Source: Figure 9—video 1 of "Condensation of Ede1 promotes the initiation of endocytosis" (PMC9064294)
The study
The authors work on clathrin-mediated endocytosis in living budding yeast (Saccharomyces cerevisiae). They ask how Ede1, an early-arriving endocytic scaffold protein (homolog of mammalian Eps15), and its different regions contribute to the start of endocytosis.

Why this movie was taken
It tests an artificial fusion, GFP-Ede1(366-900)-2×PH, made of GFP, the central region of Ede1 (a prion-like region and a coiled-coil) and two PH domains that bind the plasma membrane lipid PI(4,5)P2. It is expressed from a plasmid in cells lacking the EDE1 gene; which promoter was used here is not stated. Green is the fusion; magenta is Sla1-mCherry, a late endocytic coat protein; overlap looks white. Imaging is TIRF, which shows only the cell surface close to the coverslip. Single merged two-colour panel, with a clock in seconds; the movie covers 5 min, apparently about 1 s per distinct frame. Scale bar 2 µm.

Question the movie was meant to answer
How are the fusion protein and Sla1 distributed at the cell surface, and how does each signal behave over time relative to the other?

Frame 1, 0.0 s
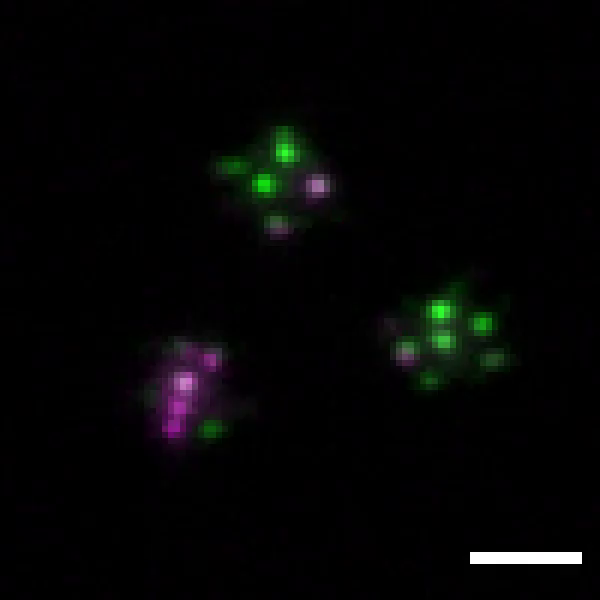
At the plasma membrane of these yeast cells, clathrin-mediated endocytosis begins when early proteins gather into a patch. Ede1 normally helps start and stabilise that patch; adaptors and clathrin accumulate, then late coat proteins such as Sla1 arrive, and actin pulls the membrane inward, after which the coat comes apart. From other work, the early phase lasts anywhere from about 30 s to 2 min, whereas Sla1 stays only about 25–28 s [PMC11451990]. Here native Ede1 is missing. Its central prion-like and coiled-coil region, which drives self-association, is instead tethered to PI(4,5)P2 by two PH domains, without Ede1's N-terminal EH domains or C-terminal region. The test is whether clustering plus membrane binding suffices to make sites that mature.

At the start, the fusion is concentrated in discrete spots on three cells rather than spread evenly over the membrane, as lipid binding alone would probably leave it. In two cells most fusion spots lack detectable Sla1, as expected of early sites, while a few carry both proteins. The remaining, Sla1-rich cell has several crowded Sla1 patches, with one strong fusion overlap and one fusion spot lacking Sla1; it may be growing there, since endocytosis concentrates at growth sites. One frame cannot show whether Sla1-free spots will mature or the shared ones will disassemble.

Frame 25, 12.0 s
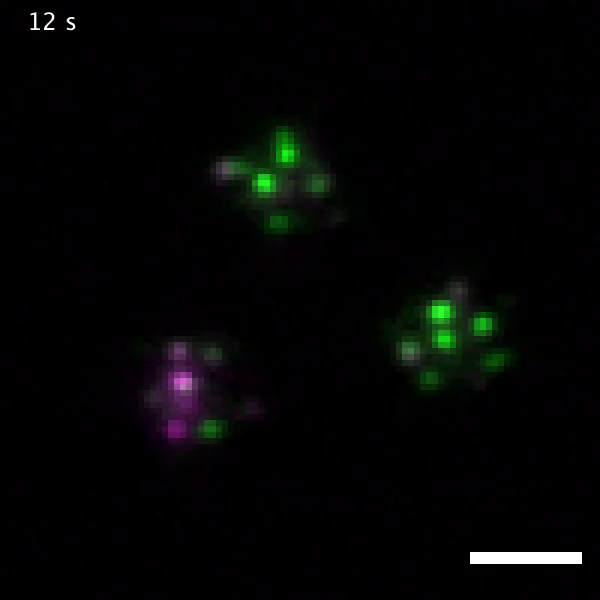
Sla1 is turning over at sites where the fusion stays, so late-coat departure is not dismantling the scaffold. In one cell, a strong shared site keeps Sla1 until about 8 s, then loses most of it by 12 s, leaving a fusion spot in place. A weaker site in the same cell loses Sla1 within about 4 s, and a shared site in the neighbouring cell loses most of its Sla1 at 10–12 s; the fusion persists at both.

Sla1 loss probably reflects vesicle internalization and uncoating, though without an actin marker an aborted coat remains possible. In normal yeast Ede1 leaves around the time the membrane bends inward. Here the PH domains, and perhaps the missing regulatory regions, may hold the clusters on the membrane, although an unresolved neighbouring cluster could mimic this.

Meanwhile, Sla1 appears at an initially Sla1-free fusion site from about 6 s, suggesting the artificial clusters can be joined by late coat. The brightest Sla1-free clusters are unchanged.

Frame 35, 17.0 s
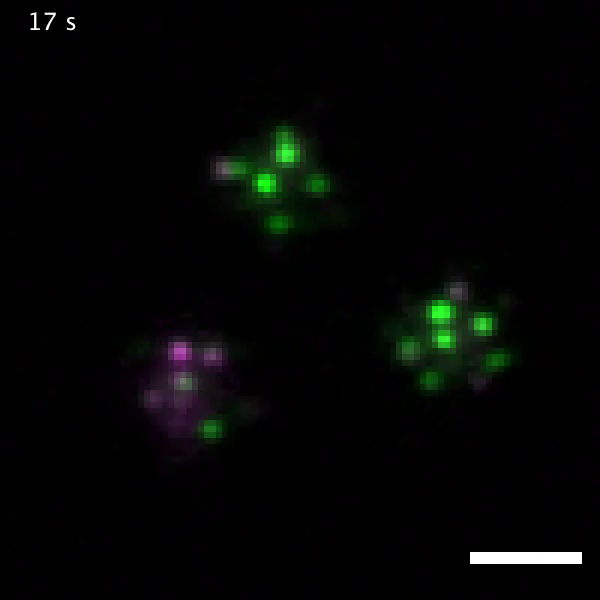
Late coat is being replaced site by site in the Sla1-rich cell, while the scaffold beneath it persists. Its brightest shared site sheds most of its Sla1 between about 13 and 17 s, yet the fusion remains there. This repeats the earlier pattern in a third cell, so retention looks like a property of the tethered scaffold rather than an oddity of one site.

A neighbouring Sla1 patch also fades away, but it had no detectable fusion and leaves none behind. Late coat can therefore assemble and depart without a visible fusion cluster, consistent with other work showing that cells lacking Ede1 still endocytose, with fewer sites initiated. Over the same seconds, three nearby weak sites gain Sla1, each probably advancing on its own timetable.

The brightest fusion clusters in the other two cells still recruit no obvious Sla1, so scaffold abundance alone does not predict late-coat arrival. They may lack adaptors or cargo, or simply need longer.

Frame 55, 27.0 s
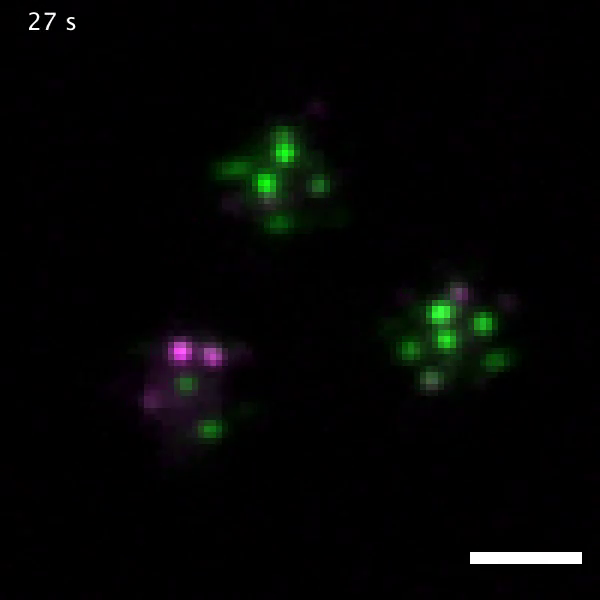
Late coat is completing its cycle at some fusion clusters and starting at others, while the clusters themselves stay on the membrane. In the cell with few Sla1 patches, the peripheral shared site loses its Sla1 between 17 and about 22 s. A shared site in the neighbouring cell does the same, and the Sla1-rich cell's central site sheds its remainder; fusion persists at all three.

A previously Sla1-free cluster at that neighbouring cell's edge gains Sla1 from about 24 s, clearly by 27 s, supporting late-coat assembly at pre-existing scaffold. Residual adaptors or cargo probably provide the link, since the fusion lacks Ede1's EH domains.

In the Sla1-rich cell, two adjacent patches build strong Sla1 without a matching rise in fusion, and a third brightens until about 22 s, then fades. Coat growth there probably relies on Ede1-independent recruitment. The scaffold and late coat thus seem only loosely coupled: Sla1 cycles over seconds, whereas most fusion clusters barely change.

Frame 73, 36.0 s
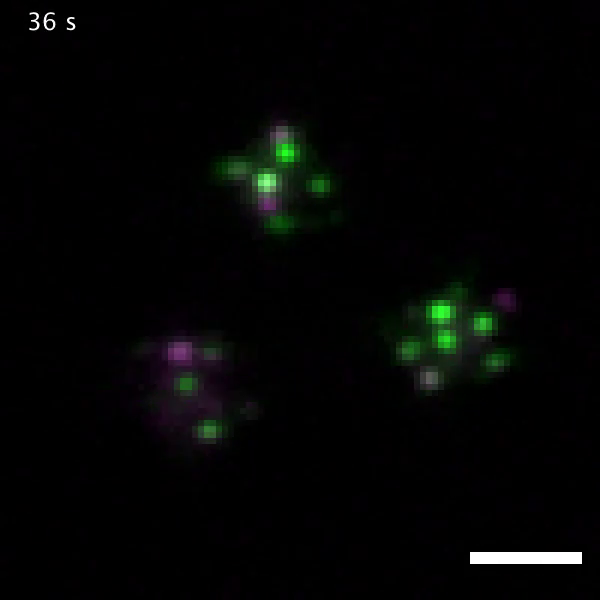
Late coat now reaches a strong scaffold cluster that had waited without it, showing that at least one such cluster can still mature. In the cell with few Sla1 patches, the bright central cluster gains Sla1 from about 28 s and holds it at 36 s with little change in fusion signal. The tip of the same cell also gains Sla1, mainly after 30 s, but on a weak outer scaffold beyond the tip's main cluster, which stays bare; the tip thus holds two neighbouring sites. A Sla1 patch beside the central cluster builds up with little fusion of its own, so late coat probably also assembles there on adaptors alone.

In the Sla1-rich cell, the two adjacent patches shed Sla1 one after the other: one loses half of it by about 32–33 s, the other starts falling then and keeps about half at 36 s. The first leaves weak fusion behind, so my earlier Ede1-independent reading is less secure for that site; strong Sla1 may have masked a small scaffold.

In the third cell, the brightest clusters still lack obvious Sla1, perhaps short of cargo or adaptors.

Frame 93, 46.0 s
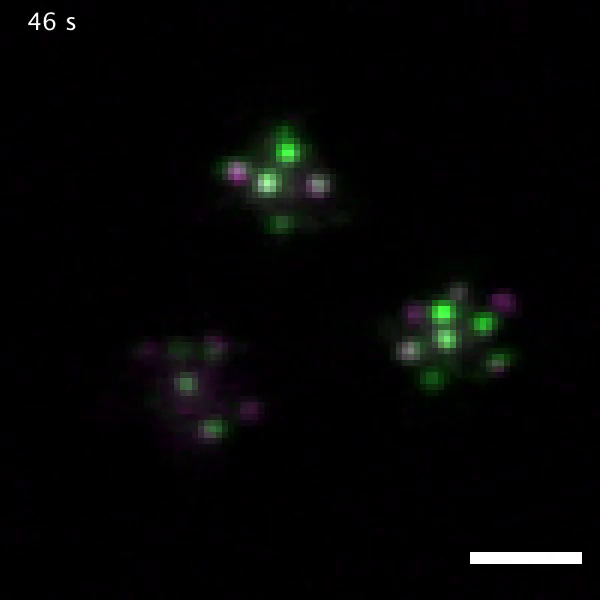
Late coat is now forming on more scaffold clusters, including one of the brightest in the third cell, where Sla1 appears at about 44 s and is clear by 46 s. That cluster's long Sla1-free period was therefore a delay rather than an inability to mature. Two clusters that shed a coat in the first 12 s also gather Sla1 again: the third cell's left cluster from about 38 s, and the first cell's right cluster by about 40–46 s. This is the first sign that a residual cluster can be reused. Sla1 builds on the first cell's left cluster too, again with little change in fusion. Two bright neighbours in the third cell still lack Sla1, so each site probably waits on its own cargo or adaptors.

Disassembly still spares the scaffold. The third cell's lower cluster, which gained Sla1 at 24–27 s, loses it by about 40 s, and the outer scaffold at the first cell's tip loses it by about 44 s; both keep fusion. The Sla1-rich cell's remaining bright patch fades by 40 s, uncovering weak fusion and further weakening my Ede1-independent reading there. However, the Sla1 patch beside the first cell's central cluster disappears without leaving distinct fusion, so visible scaffold still seems dispensable at some sites.

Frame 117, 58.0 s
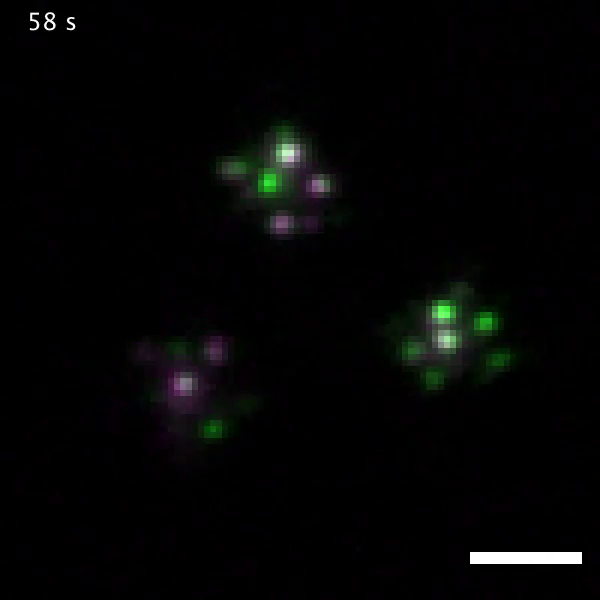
More scaffold clusters that have already released one late coat now acquire another, so a tethered cluster seems able to support repeated rounds. In the first cell, Sla1 returns from about 50–54 s at the lower cluster, which had lost it within the first few seconds, and stays on the right cluster, which had shed it by 12 s. In the Sla1-rich cell, the central site that shed Sla1 by 27 s regains it from about 54 s. Fusion that stays behind can probably collect fresh adaptors and cargo, although separate sites too close to resolve could look like reuse. At the first cell's tip the new Sla1, strong from about 50–52 s, sits on the main cluster rather than on the outer scaffold that carried the earlier coat, so it is a neighbouring site's turn and not reuse.

The first cell's bright central cluster completes its cycle: Sla1, present since about 28 s, is mostly gone by 57 s, while fusion remains. Two peripheral clusters in the third cell and the lower cluster in the Sla1-rich cell likewise lose Sla1 but keep fusion. The third cell's outermost Sla1 patch disappears by about 50 s without visible fusion, again showing a coat independent of detectable scaffold. One bright cluster there still lacks clear Sla1.

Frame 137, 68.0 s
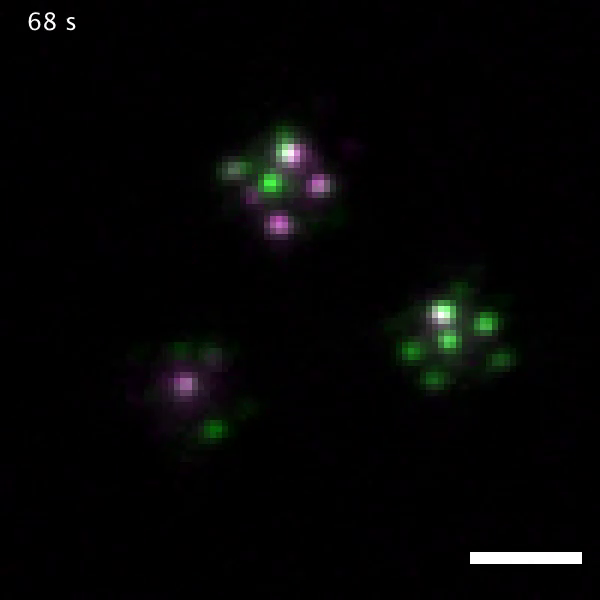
Late coat is passing between adjacent scaffold clusters in the third cell. The bright cluster that acquired Sla1 at about 44 s loses most of it between 62 and 68 s, while its bright neighbour, the brightest in that cell, gains Sla1, clearly from about 66 s. Fusion stays at both. That first coat lasted about 20 s, within the usual Sla1 range, so the late stage probably runs on near-normal timing even though the scaffold does not leave. The sites overlap in time, which fits independent maturation better than one coat moving between them.

In the first cell, Sla1 keeps building on the main tip cluster, in the first coat seen there. It also rises at the right and lower clusters, both of which shed a coat in the first 12 s, strengthening the case for real second rounds at these two, while the central cluster remains without a new coat, so reuse is not immediate. The Sla1-rich cell's central site holds its second coat; its upper patch sheds most Sla1, revealing weak fusion, so visible scaffold again outlasts coat.

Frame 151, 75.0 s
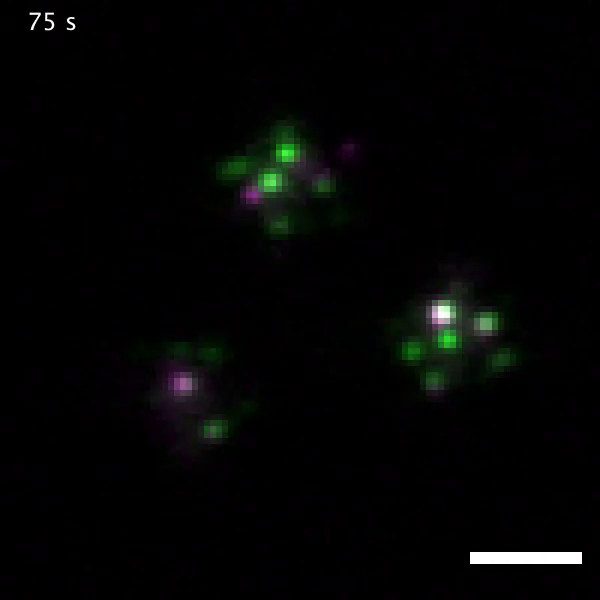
Second-round late coats are now coming apart without taking the scaffold with them. In the first cell, all three strong shared sites shed most of their Sla1: the lower cluster falls sharply by about 72 s, the right and main tip clusters by 74–75 s, and fusion stays at each. The lower and right clusters had each shed a coat in the first 12 s, and their second coats were strong for roughly 17 s; the main tip cluster's first lasted roughly 24 s. The residual clusters therefore seem to support a complete second coat cycle, though without an actin marker internalization is inferred.

New coats continue elsewhere. The third cell's brightest cluster, long without Sla1, is now strongly co-labelled. In the Sla1-rich cell, the lower cluster, bare of Sla1 at 68 s, regains it by 75 s, another probable reuse. In the third cell, a peripheral cluster gains Sla1 steadily from 69 s as the inner one loses its remainder. The first cell's central cluster may be starting again, and a Sla1 patch beside it strengthens with little fusion of its own, supporting scaffold-independent assembly there.

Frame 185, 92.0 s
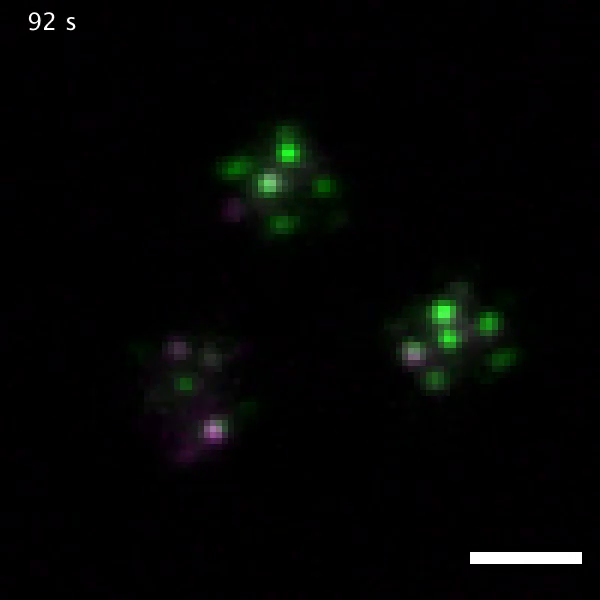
Late coat is completing its cycle on the third cell's slowest bright cluster, so even this long-waiting scaffold supports a roughly normal-length coat stage. Its Sla1, clear from about 66 s, falls between 84 and 89 s and is nearly gone by 92 s; its peripheral neighbour follows almost the same course. Fusion stays at both. The Sla1-rich cell's central site also sheds its second coat, between about 80 and 86 s, again leaving a weak cluster.

New coats form alongside these losses. Sla1 rises at the third cell's left cluster from about 84 s, the third coat seen there, strengthens on the Sla1-rich cell's lower cluster, and appears weakly at two sites above. The first cell's central cluster regains Sla1 around 84 s, some 30 s after losing its earlier coat, probably a second round. However, the adjacent Sla1 patch vanishes as this begins, so a merging or shifting neighbouring coat could contribute. An isolated patch at that cell's edge fades without visible fusion.

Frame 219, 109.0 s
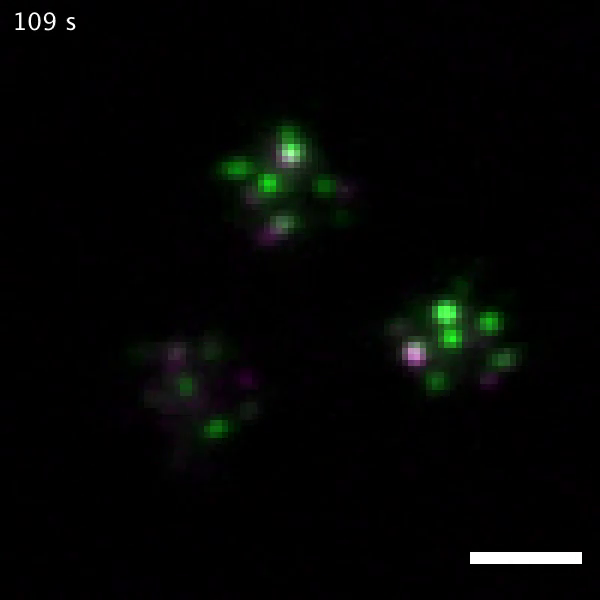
Single scaffold clusters now appear to go through coat cycles in quick succession. At the third cell's left cluster, the Sla1 that arrived around 84 s is mostly gone by 98 s, begins returning by 104 s and is strong by 109 s, while fusion persists throughout. A gap of only a few seconds is short for fresh cargo and adaptor collection, so the next coat was probably already being prepared there, or two unresolved sites are taking turns. The first cell's main tip cluster likewise regains Sla1 at about 100–104 s, its second coat, some 27 s after shedding the first.

Disassembly again leaves fusion behind at the first cell's central cluster, where the probable second coat lasts about 15–20 s, and at the Sla1-rich cell's lower cluster, which sheds Sla1 by about 100 s.

The first cell's lower cluster gains Sla1 from about 100 s. Beside it, a Sla1 patch grows with little fusion of its own, so coat may be assembling at the cluster's margin or at a separate site independent of it.

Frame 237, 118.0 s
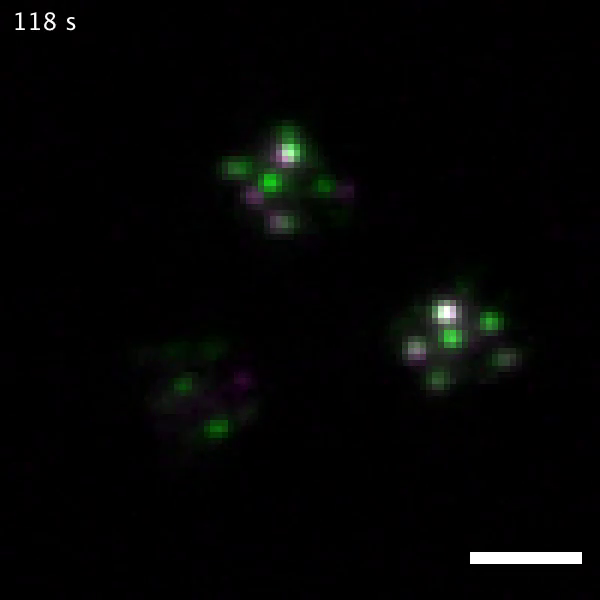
The third cell's brightest scaffold cluster now builds a second late coat: bare of Sla1 at about 96–100 s after shedding the first, it regains Sla1 over 104–112 s and is strongly co-labelled by 118 s, with no matching rise in fusion. Its scaffold evidently stayed usable.

As it fills, another cluster empties. At the left cluster, Sla1 peaks around 112 s and drops most sharply between 116 and 118 s. Counted from its return near 104 s, that coat lasted about 14 s, at the short end of the usual range. Fusion remains there. Sla1 sat only slightly off the fusion centre, about as on other clusters, so nothing here shows that this coat formed at the scaffold's margin, though two closely spaced sites taking turns remain possible.

In the first cell, the main tip cluster keeps its coat. The Sla1 patch beside the lower cluster is gone by about 114 s without leaving distinct fusion, while a patch flanking the central cluster strengthens. Coat also seems able to form next to scaffold, perhaps on adaptors concentrated nearby. The Sla1-rich cell's upper site loses Sla1 by about 112 s, leaving only weak fusion.

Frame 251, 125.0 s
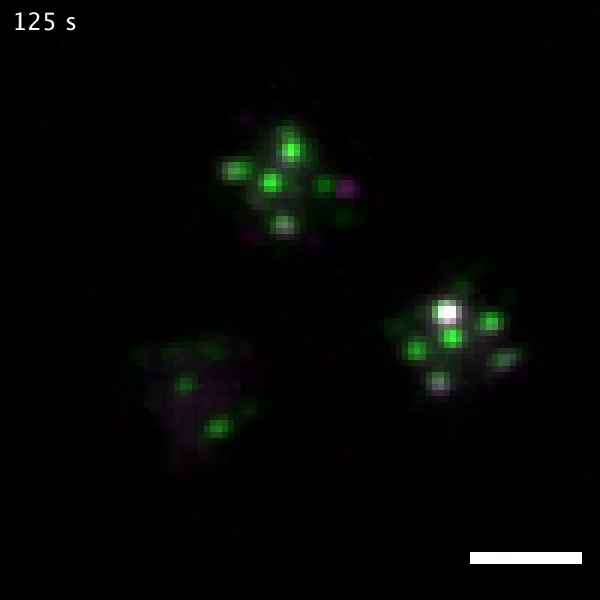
The tethered scaffold at the first cell's main tip cluster now releases its second late coat, so repeated use does not seem to exhaust it. Sla1, back since about 101–104 s, drops sharply between 122 and 126 s. Both coats on this cluster lasted a little over 20 s, fitting a normal late stage run off a scaffold that stays. The third cell's left cluster likewise loses its remaining Sla1 by about 122 s and keeps its fusion.

New coats replace these. Sla1 rises on the first cell's left cluster, opposite its right-hand weak site, from about 118 s and on the third cell's lower cluster by 124 s, while that cell's brightest cluster stays strongly co-labelled.

Coat without matching scaffold also turns over: the patch flanking the first cell's central cluster fades by 124 s as another, just beyond a weak fusion cluster, strengthens with little fusion of its own. The Sla1-rich cell is now nearly free of distinct Sla1 patches, though its weak clusters persist.

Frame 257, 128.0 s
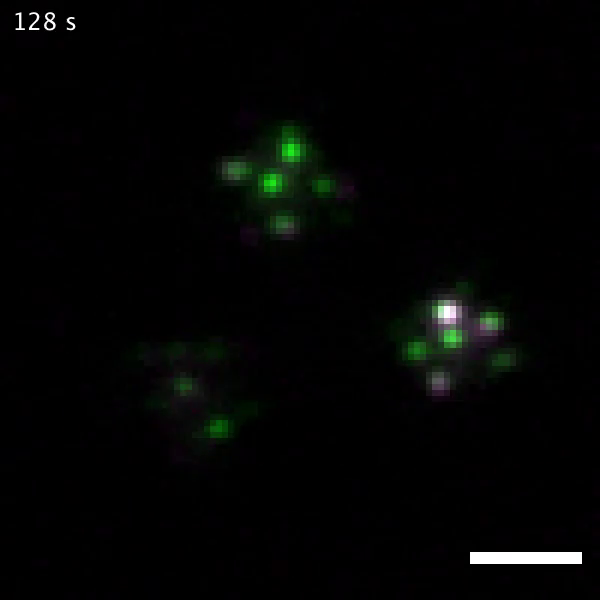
A coat that formed beside the scaffold, rather than on it, now comes apart quickly. In the first cell, the Sla1 patch just beyond the weak fusion cluster loses most of its signal between 125 and 127 s and leaves no fusion where it stood, while the neighbouring cluster stays. A drop within about 2 s fits internalization and uncoating, although an aborted coat could look similar. Late-coat departure is therefore similarly abrupt with or without visible scaffold beneath it.

In the third cell, Sla1 appears by 128 s along the inner margin of the peripheral cluster nearest the brightest one. This off-centre start supports coat assembly at the scaffold's border, perhaps on adaptors gathered there, but it has been seen too briefly to call a new cycle. The brightest cluster keeps the coat it has carried since about 112 s, now some 16 s old and still within the usual Sla1 range. Most other fusion clusters change little.

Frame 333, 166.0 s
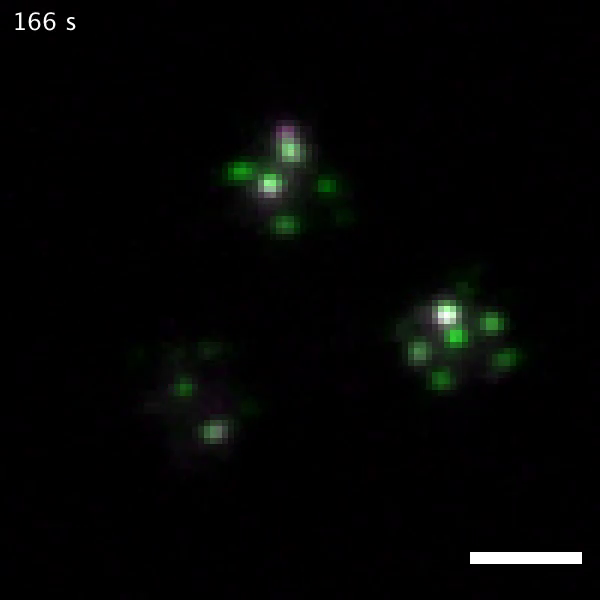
The third cell's brightest scaffold cluster completes its second late-coat cycle and gathers a third, so coats come and go while the tethered platform stays. Its Sla1, present since about 112 s, is mostly gone by about 135 s, giving a coat of roughly 20 s. Sla1 then returns around 160 s and is strong at 166 s, with fusion throughout. In that gap its inner neighbour gains a coat by 140 s and loses it by about 160 s, and the left cluster follows, peaking around 154–160 s and fading by 166 s. Such staggered timing fits independent maturation, perhaps set by local cargo and adaptors.

In the first cell, the left cluster releases its coat by about 150 s, the lower one loses, regains and again loses Sla1, and the tip and central clusters start new coats. At the tip both neighbouring scaffolds now carry Sla1 together: the main cluster from about 153 s, its third coat, and the weak outer one most clearly after 158 s. The Sla1-rich cell's lower cluster also recruits Sla1 by 147 s.

The inner-margin Sla1 seen at 128 s on the third cell's peripheral cluster was largely gone by about 135–140 s, so it was probably a brief or aborted coat, or one already ending.

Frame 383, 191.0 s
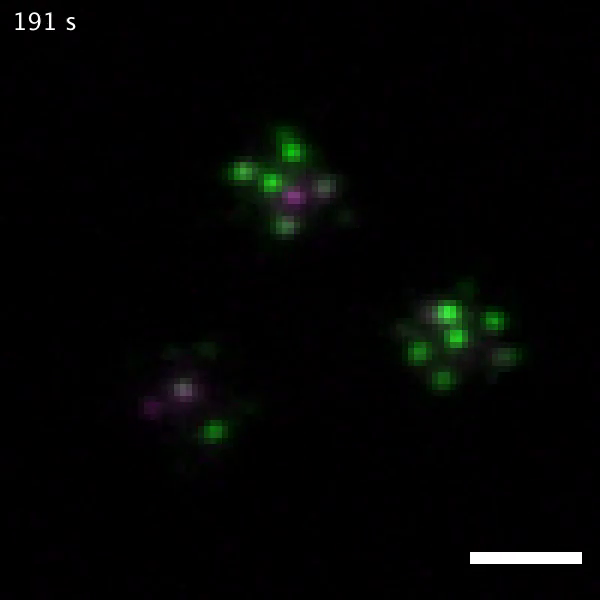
Late-coat lifetime at the third cell's brightest cluster stays much the same from round to round: the Sla1 that returned around 160 s is still strong at 174 s and largely gone by 182 s, again about 20 s, with fusion undiminished. The scaffold therefore probably influences where coat forms more than how long it lasts. A flanking Sla1 patch, distinct from 170 s, outlasts that coat, peaks at about 180–184 s and has dimmed to about half by 190 s, with no distinct fusion under it, so it behaves as a separate site.

In the first cell, the tip's two scaffolds shed Sla1 together by 178 s and the central cluster by 182 s; fusion remains at all three, weakest beyond the tip. New coats form on its right cluster by 182 s, the third there, and later on its lower and left ones, while Sla1 builds between clusters with little fusion.

In the Sla1-rich cell, the lower cluster releases its coat by 174 s; the central one regains Sla1 by 187 s.

